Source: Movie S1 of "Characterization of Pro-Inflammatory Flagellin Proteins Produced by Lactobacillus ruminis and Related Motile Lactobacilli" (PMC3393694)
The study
The authors compare L. ruminis strains isolated from humans and from cows, looking at the cells by microscopy, at the genes for building flagella and their expression, and at how human intestinal epithelial cells respond to the bacteria and their flagellin.

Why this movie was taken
It is part of the basic description of how cells of one strain behave in liquid. The strain is ATCC27782, a bovine isolate; L. ruminis is a rod-shaped bacterium that tends to form end-to-end chains. The bacteria were grown in MRS broth and viewed with a light microscope, recorded with a USB eyepiece camera. There is one panel, with no fluorescent marker or stain mentioned, so the colours report nothing. For motility checks in general, the methods describe phase contrast, glass capillary tubes and a stage held at 37 °C; it is not stated whether all of this applies to this movie. Growth phase, frame interval, duration and scale are not given, and no clock or scale bar is printed.

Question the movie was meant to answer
Do cells of this strain move in broth, and if so, how do single cells and chains behave?

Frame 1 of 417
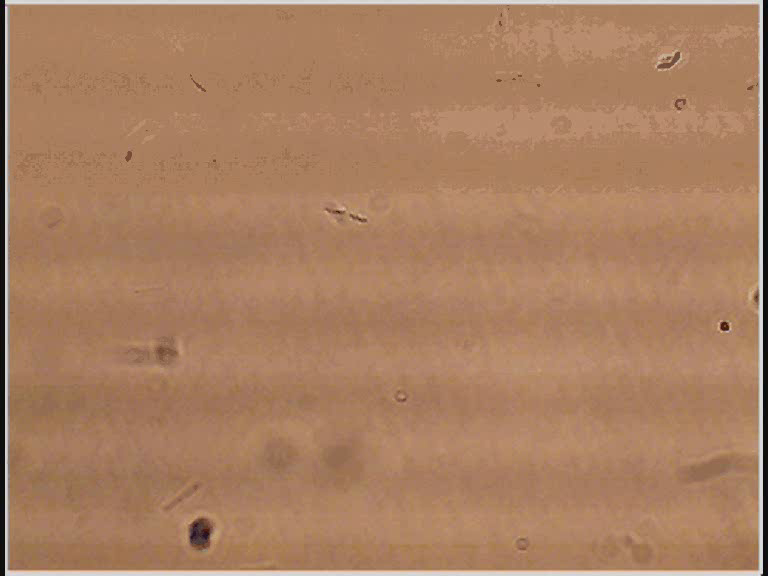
Lactobacillus ruminis is a Gram-positive rod that divides across its middle, and its daughters often stay joined by shared wall at the poles, building chains. In flagellated bacteria generally, each flagellum is a helical flagellin filament turned by a rotary motor in the membrane, driven by ion flow. Many species gather several filaments into a bundle, but flagellum staining of bovine L. ruminis strains showed only one or two per cell (PMC4393605), so propulsion here may rest on very few motors. A chain poses a harder problem, because any thrust from its separate cells must add up against the drag of a longer, possibly flexible body. The movie asks whether this bovine strain actually swims in broth, and whether chained cells can do so together.

At the start, the cells are sparse, so each can be followed largely free of its neighbours. Slender rod-like forms lie in several orientations, and two lie nearly end to end near the middle of the field, probably a short chain or a recently divided pair. Fainter, blurred forms suggest material at other depths. The round dark bodies and small rings are probably debris or dirt in the optics. Flagella are too thin to resolve here, and one frame cannot separate swimming from Brownian jitter or drift; independent, directed paths would.

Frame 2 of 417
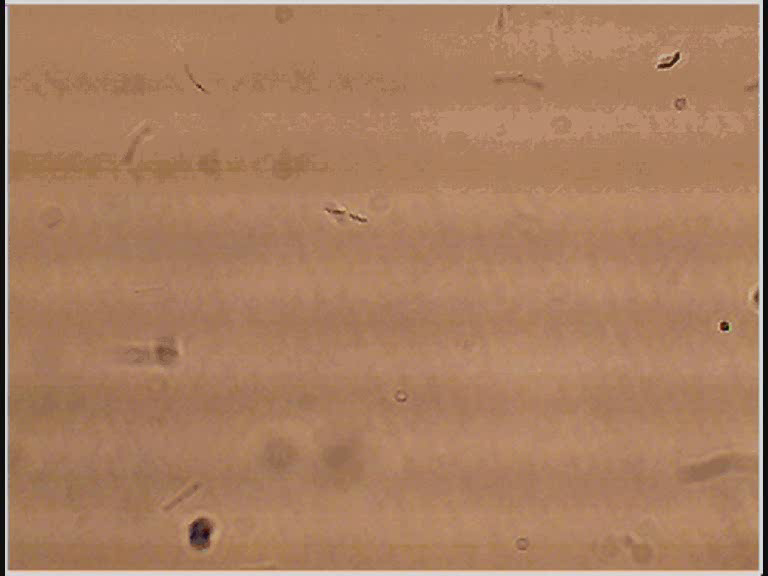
The bacteria can show no swimming over this step, because it is almost certainly the same camera picture drawn more completely: the background outside the redrawn patches is practically unchanged. Several cells near the top now appear as longer, gently curved bodies. A row of separate specks there has become one continuous bowed filament, and a short dark fragment to its left now extends into a bent, out-of-focus rod. None of this is growth, since rods elongate over many minutes.

The curved and bent outlines fit short chains, in which daughters held together by wall at their poles can meet at a slight angle, but the junctions are not resolved there, so a single long, curved cell remains possible. The pair noted earlier near the middle keeps a gap between its two straight halves, as two joined cells would, though incomplete drawing could also leave a gap. The lack of displacement says nothing about motility, because no time has passed between the two drawings.

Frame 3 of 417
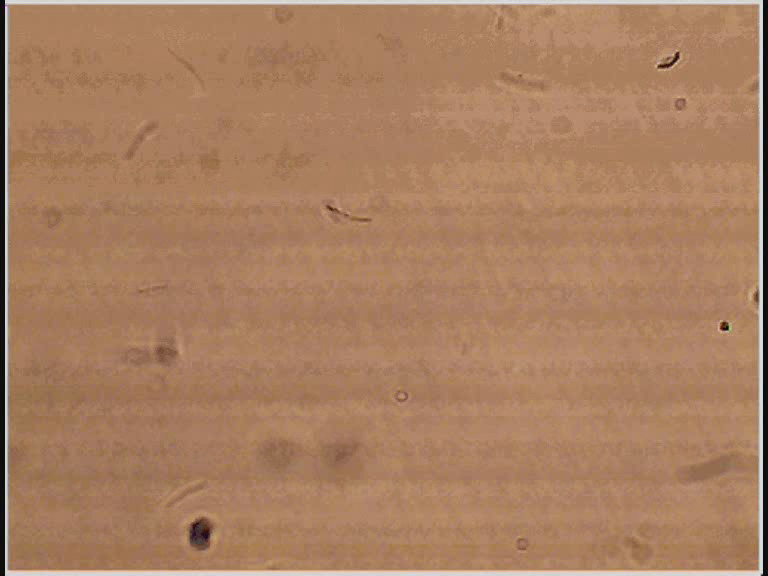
Some bacteria now shift slightly while the round dark bodies and small rings hold still, so the bacteria, not the camera, are moving. The bowed filament near the top and the slender rod near the large dark body each move only about a twentieth of their length, broadly the same way. A shared direction fits a slow current in the broth at least as well as flagellar thrust, so this is not yet evidence of swimming. The blurred rod to the filament's left was too incompletely drawn before for its shift to be trusted. The dark curved form near the top and the large blurred kinked one do not move, perhaps because they are stuck to glass or are dirt.

The top filament also seems to reverse its bow, as a curved body would if it rolled about its long axis. In swimming bacteria the body counter-rotates against its flagella, but Brownian rotation or incomplete drawing could look similar.

The middle pair now shows two straight segments meeting end to end at a thin joint with a slight bend, which favours a joined two-cell chain over one smoothly curved cell.

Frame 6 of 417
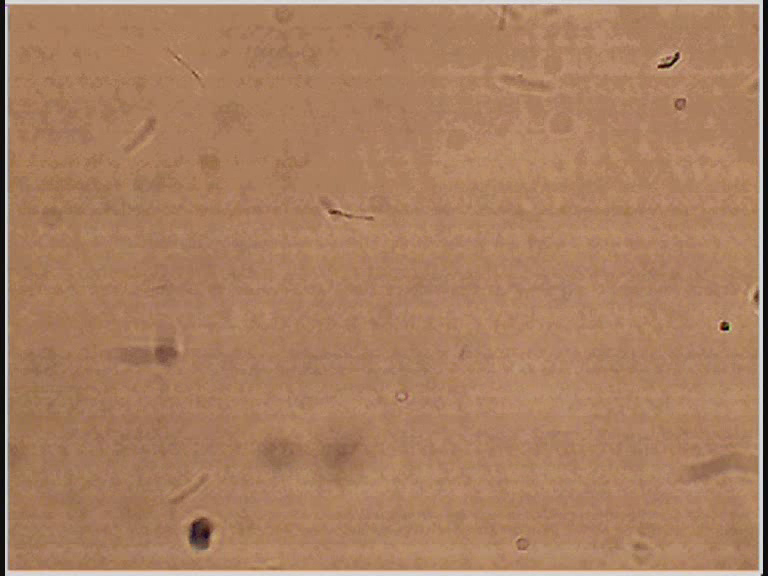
The bacteria have shifted and tilted only slightly, and only one fresh picture falls in this short stretch, so a sustained run could not have shown itself. The filament near the top advances a further twentieth of its length, mainly along its own axis, and looks straighter. The slender rod beside the large dark body lies at a steeper angle. The dark bodies and rings stay fixed. Because the cells change differently, a uniform current alone explains this less well than it did the earlier shift. Brownian rotation, weak flagellar torque or local shear could all contribute.

The top filament's loss of bow fits a curved body rolling until its bend faces the viewer, though flexing or a compression redraw could look the same. The sharp middle body again consists of two straight halves joined at a thin, bent junction. A broader blur crosses its end at a different angle. Its poorer focus suggests a separate cell passing at another depth rather than a third member of the chain, but contact cannot be excluded. The large blurred kinked form has kept its place, so it may be a stuck cell or dirt.

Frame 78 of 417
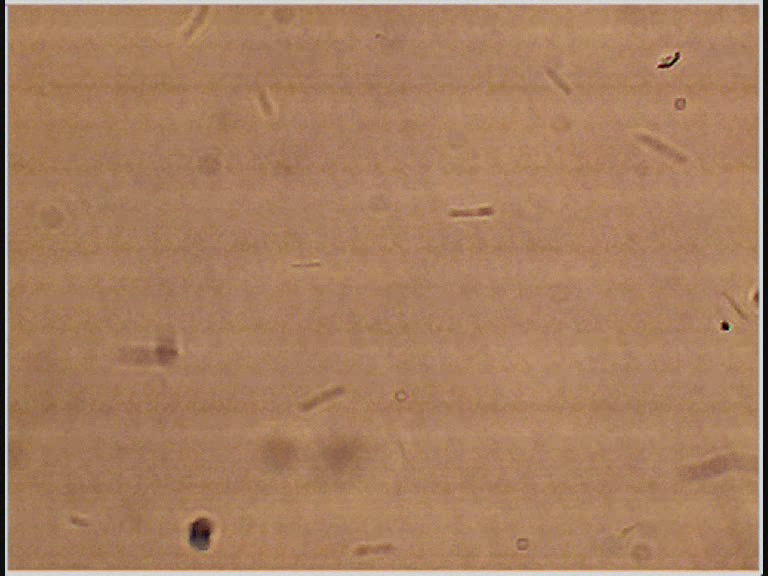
The bacteria are already swimming: followed picture by picture, neighbours leave on different headings, mostly along their own long axes, while the dark bodies and rings stay put. The curved filament near the top travels about two body lengths obliquely downward; the blurred rod to its left goes about as far upward and reaches the top edge; and the slender rod by the large dark body climbs obliquely. At the far edge a thin rod enters against the general rightward traffic. One current could not carry suspended cells along such different axes, so flagellar thrust is the better explanation.

The middle pair proves to have had company. A blurred rod overlapping one end parts from it within a few pictures and goes the opposite way, more than three body lengths up and away, so that rod was a separate cell or came loose here.

The two-segment body itself persists, advancing about two body lengths along its axis. Its joint stays near mid-length while the bend alternates from side to side, so it is very probably a two-cell chain swimming as a unit. Regular alternation fits a rigid bend rolling as the body counter-rotates against its flagella, though flexing at the joint is possible.

The blurred kinked form has not moved and is a stuck cell or dirt.

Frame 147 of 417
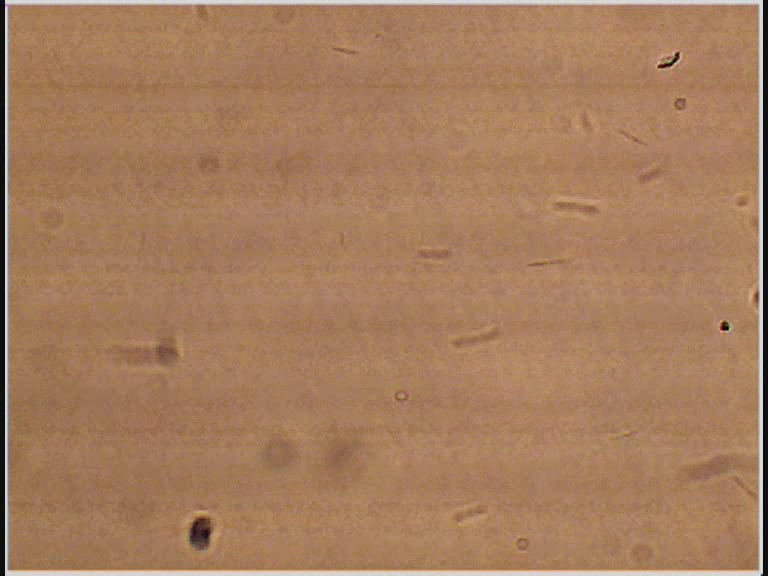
The bacteria are still swimming, and now some steer in curves. Neighbours travel different ways, each roughly along its own long axis: the longer rods and most others head one way, while a thin rod between two of them and a short, blurred rod travel nearly the opposite way. A slanted thin rod and a steeper blurred one also follow their own slants. A current should carry nearby cells together whatever their orientation, and Brownian motion rarely keeps a heading, so flagellar thrust is the better explanation. Shear between depths is less likely, because blurred rods go both ways.

The thin rod that entered at the far edge is the clearest case. It swims about four body lengths and turns its body by about 50 degrees as its path bends, so it always points where it is going. A drifting rod would not have to do that.

The two-segment body advances nearly two lengths while its bend flattens, arches the opposite way and returns about every nine frames. That regular swing of up to about 20 degrees each way is what a rigid bent pair should show when it rolls against its rotating flagella. Repeated flexing at the joint, or faster rolling sampled too sparsely, cannot be excluded.

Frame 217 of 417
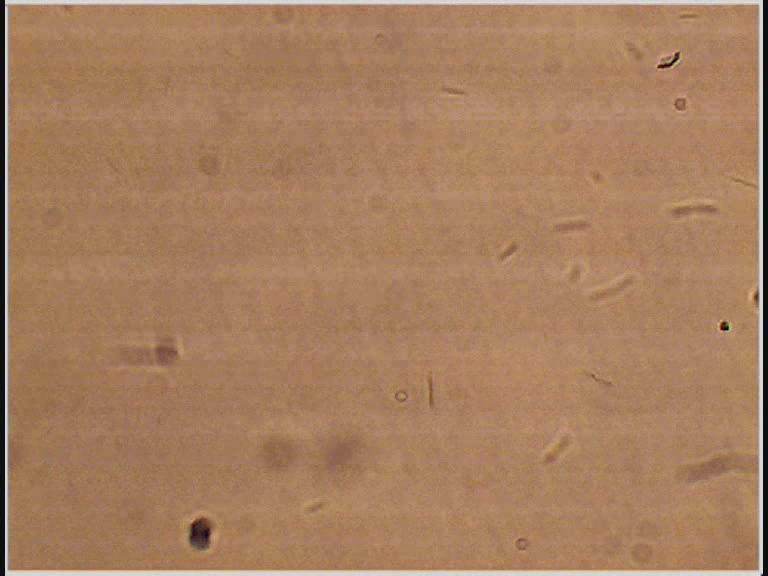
The bacteria are swimming along their own long axes, which strengthens the earlier reading. Among close neighbours, the larger rods advance together while a short slanted rod moves against that traffic and a short, probably tilted rod crosses it. Lower down, one thin rod runs obliquely the opposite way. The thin rod that had been swimming against the traffic turns through nearly a right angle, so that it now points and slides across the other rods' headings. A converging current might gather the similarly moving cells, but could hardly steer one rod round so smoothly, so flagellar thrust is probably carrying them.

The larger rods can be followed continuously. The two-segment chain advances about 2.1 of its lengths, another long curved body about 2.5, and a shorter rod about 3.5, so headings persist, as Brownian motion would not allow. The actual distances are similar, so the longer bodies lose little ground to their added drag; flagella on more than one cell might offset it. The chain's bend again swings from side to side about every nine frames while it advances, fitting a rolling bent body.

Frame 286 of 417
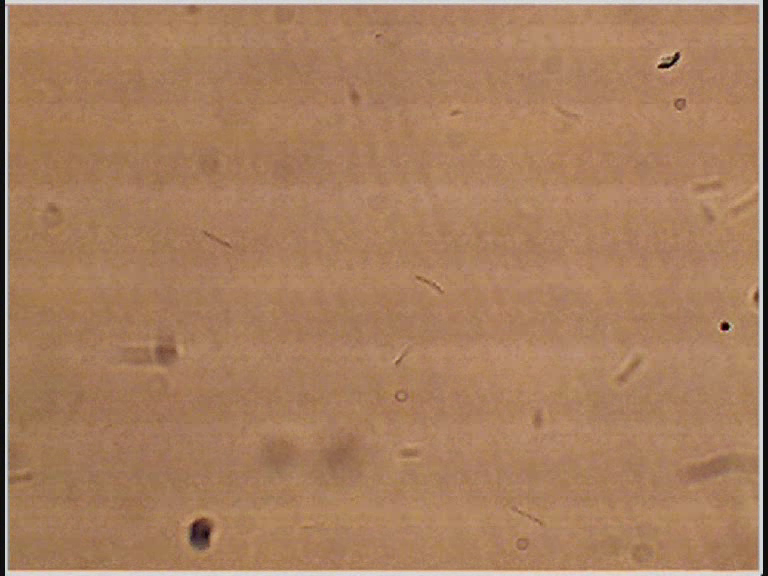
The bacteria are still swimming, and sharply focused, similarly slanted rods pass in opposite directions. Near the centre, a thin rod advances along its long axis toward the upper left, while a similarly tilted one below it slides toward the lower right. A short rod near the small ring moves down its own slant, opposite to the broad rod farther right. One current could hardly do this, whereas each cell's own flagella could.

The lower of the two slanted rods is the one that had turned across the traffic. It has swung by a further 50 degrees or so in the same sense, so it has almost reversed its original heading by a smooth curve, not a stop. In other flagellated bacteria, counter-rotation of body and flagella bends paths close to a surface (PMC4438609); this cell may be near the glass.

The central rod's tilt swings between shallow and steep as it advances. That fits wobbling of a body turning against its flagella, though Brownian rotation may contribute.

Near the edge, two rods form a T and then separate, so they were overlapping, not chained. The earlier group, including the two-segment chain, leaves across that edge. Its cells moved almost wholly along their axes, with little sideways slip, so a strong shared flow is unlikely. The focus is changed midway, so blur does not mark one depth throughout.

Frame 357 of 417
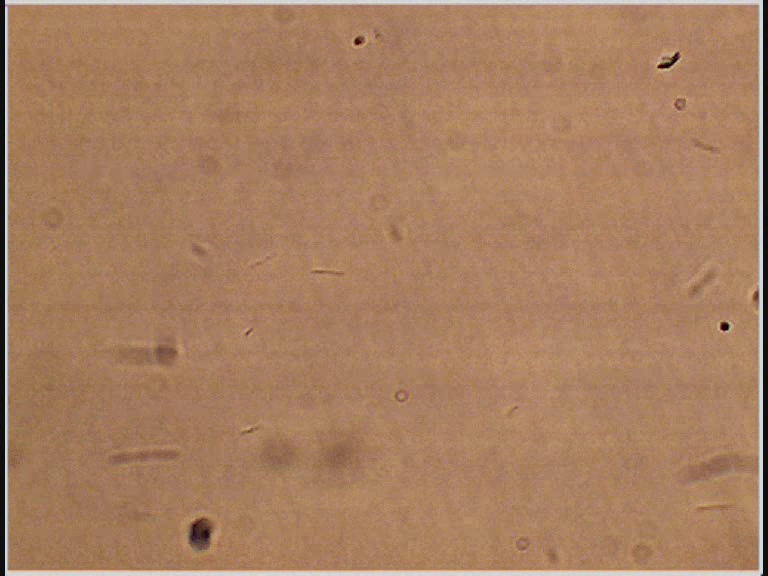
The bacteria are still swimming, each on its own heading, and this stretch adds that they also turn out of the plane of view. Near the top, a thin rod swims in obliquely, levels beside a fixed speck and then shortens into a compact dark spot, as a rod would if it tipped until seen nearly end-on. Flagellar torque, Brownian rotation or a pole catching on the glass could do this. A cell's visible length is therefore only a minimum, and some apparently short swimmers may be tilted rods.

In the middle, two thin rods approach head-on, slide past each other almost side by side, and draw apart along their own axes without visibly deflecting one another. Two cells meeting in the same sharp plane and going opposite ways are hard to explain by flow. Lower down, the rod that has been turning all along straightens out after about four more body lengths. It now swims more than 180 degrees from the heading on which it entered.

A nearly straight body about twice as long as most rods enters at the edge and advances about one and a half of its lengths, tilting slightly. It is probably a chain of unseparated daughters, but its joints are not resolved well enough to count. Its motion stays along its axis, as joint swimming would, though some drift cannot be excluded for one body.

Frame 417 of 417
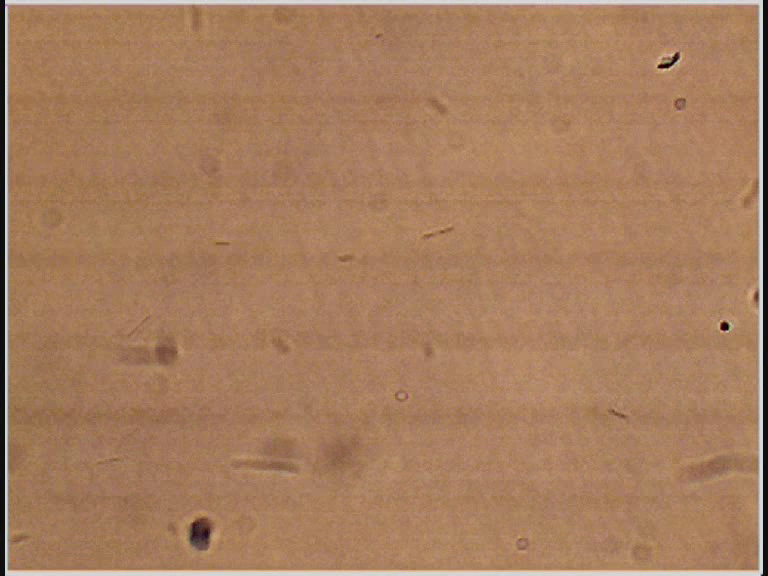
The bacteria are still swimming at the end, and a probable chain also keeps a heading. The long body advances by about 1.4 of its lengths, roughly along its axis. As it goes, it bows briefly and then levels out, consistent with rolling or slight flexing. A thin rod slides past its rear end the opposite way, and two blurred rods move crosswise. Joint thrust from its cells is therefore likelier than drift, although which cells push cannot be seen.

The upended cell near the top gives a complete reorientation. It stays nearly in place as a dark spot beside the speck, then tips back down as a broader, blurred rod and swims away obliquely downward, turned by well over a right angle from the heading on which it came. The blur suggests that it left at another depth, perhaps after one pole had caught on the glass. This resembles a tumble in effect, but no flagella are seen, so motor switching is only one possible cause. A short rod near the centre also appears alternately as a compact spot and side-on while advancing.

All the cells pause together whenever a picture is repeated, so only averaged speeds are meaningful. Overall, the movie supports motile single cells, and it makes swimming by joined cells very likely, without resolved flagella.

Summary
In flagellated bacteria generally, membrane motors turn helical flagellin filaments, and the cell body counter-rotates as thrust drives it through liquid. This movie shows the bodies but not the flagella, with no clock, so times are frame numbers only. Only about half of the 417 frames are new pictures, and frames 1–6 hold just three, too few to judge swimming. By frame 78 neighbours had left on different headings, and a blurred rod had parted from a two-segment body, probably a two-cell chain. That chain kept advancing along its axis, its bend swinging from side to side about every nine frames, until it left the field near frame 263. A thin rod entering near frame 70 swam a smooth curve of about 230 degrees by frame 357, its body always pointing along its path. Thin rods met head-on and passed near frames 333–351. One rod upended near frame 357, stayed put, then lay down and left on a new heading. A long body, probably a chain, advanced about three lengths from its entry near frame 280 to the end. Growth and division were not seen.

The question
Yes, cells of ATCC27782 swim in broth. In the 30 elongated paths that could be analysed, bodies moved about eight times faster along their axes than sideways, on headings in every direction, and the drift they shared was about a tenth of their speed. Rods keep headings for several body lengths, and some curve, wobble or tip out of plane. Joined cells very probably swim too: five bodies of double length or more travelled along their axes, on different headings, at roughly four-fifths of the typical single-rod speed. Their joints are seen only partly, so cell number is uncertain. Averages are about 3–10 body lengths per 100 frames; true speeds need the frame interval. In the companion movie of human strain ATCC25644, followed cells typically shifted about a quarter of a body length over 70 frames, though its frame interval may differ. Other work found that strain without flagella and bovine strains with one or two per cell (PMC4393605).

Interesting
1. A thin rod makes a U-turn by steady curving (frames 70–370), and several other thin rods curve the same way, though not all. Swimming near glass bends paths in other bacteria (PMC4438609); a slightly bent body or off-axis flagellum could also do it. I am sure of the turn and only moderately sure of the surface. Tracking at known distances from the glass would test this.

2. The two-segment chain's bend alternates regularly while it advances (frames 15–240). A rigid bend may be rolling against the flagella, or the joint may flex. I am fairly confident in rolling, because the rhythm is regular, but sparse pictures may hide a faster rate. High-speed imaging with labelled flagella and a membrane dye would separate these, and show whether both cells push.

3. A rod upends, pauses and leaves on a new heading (frames 351–405). This could be a tumble, a pole briefly caught on the glass, or Brownian turning. I am sure of the reorientation, unsure why. Three-dimensional tracking away from surfaces, with flagellin, motor and chemotaxis mutants, would tell.

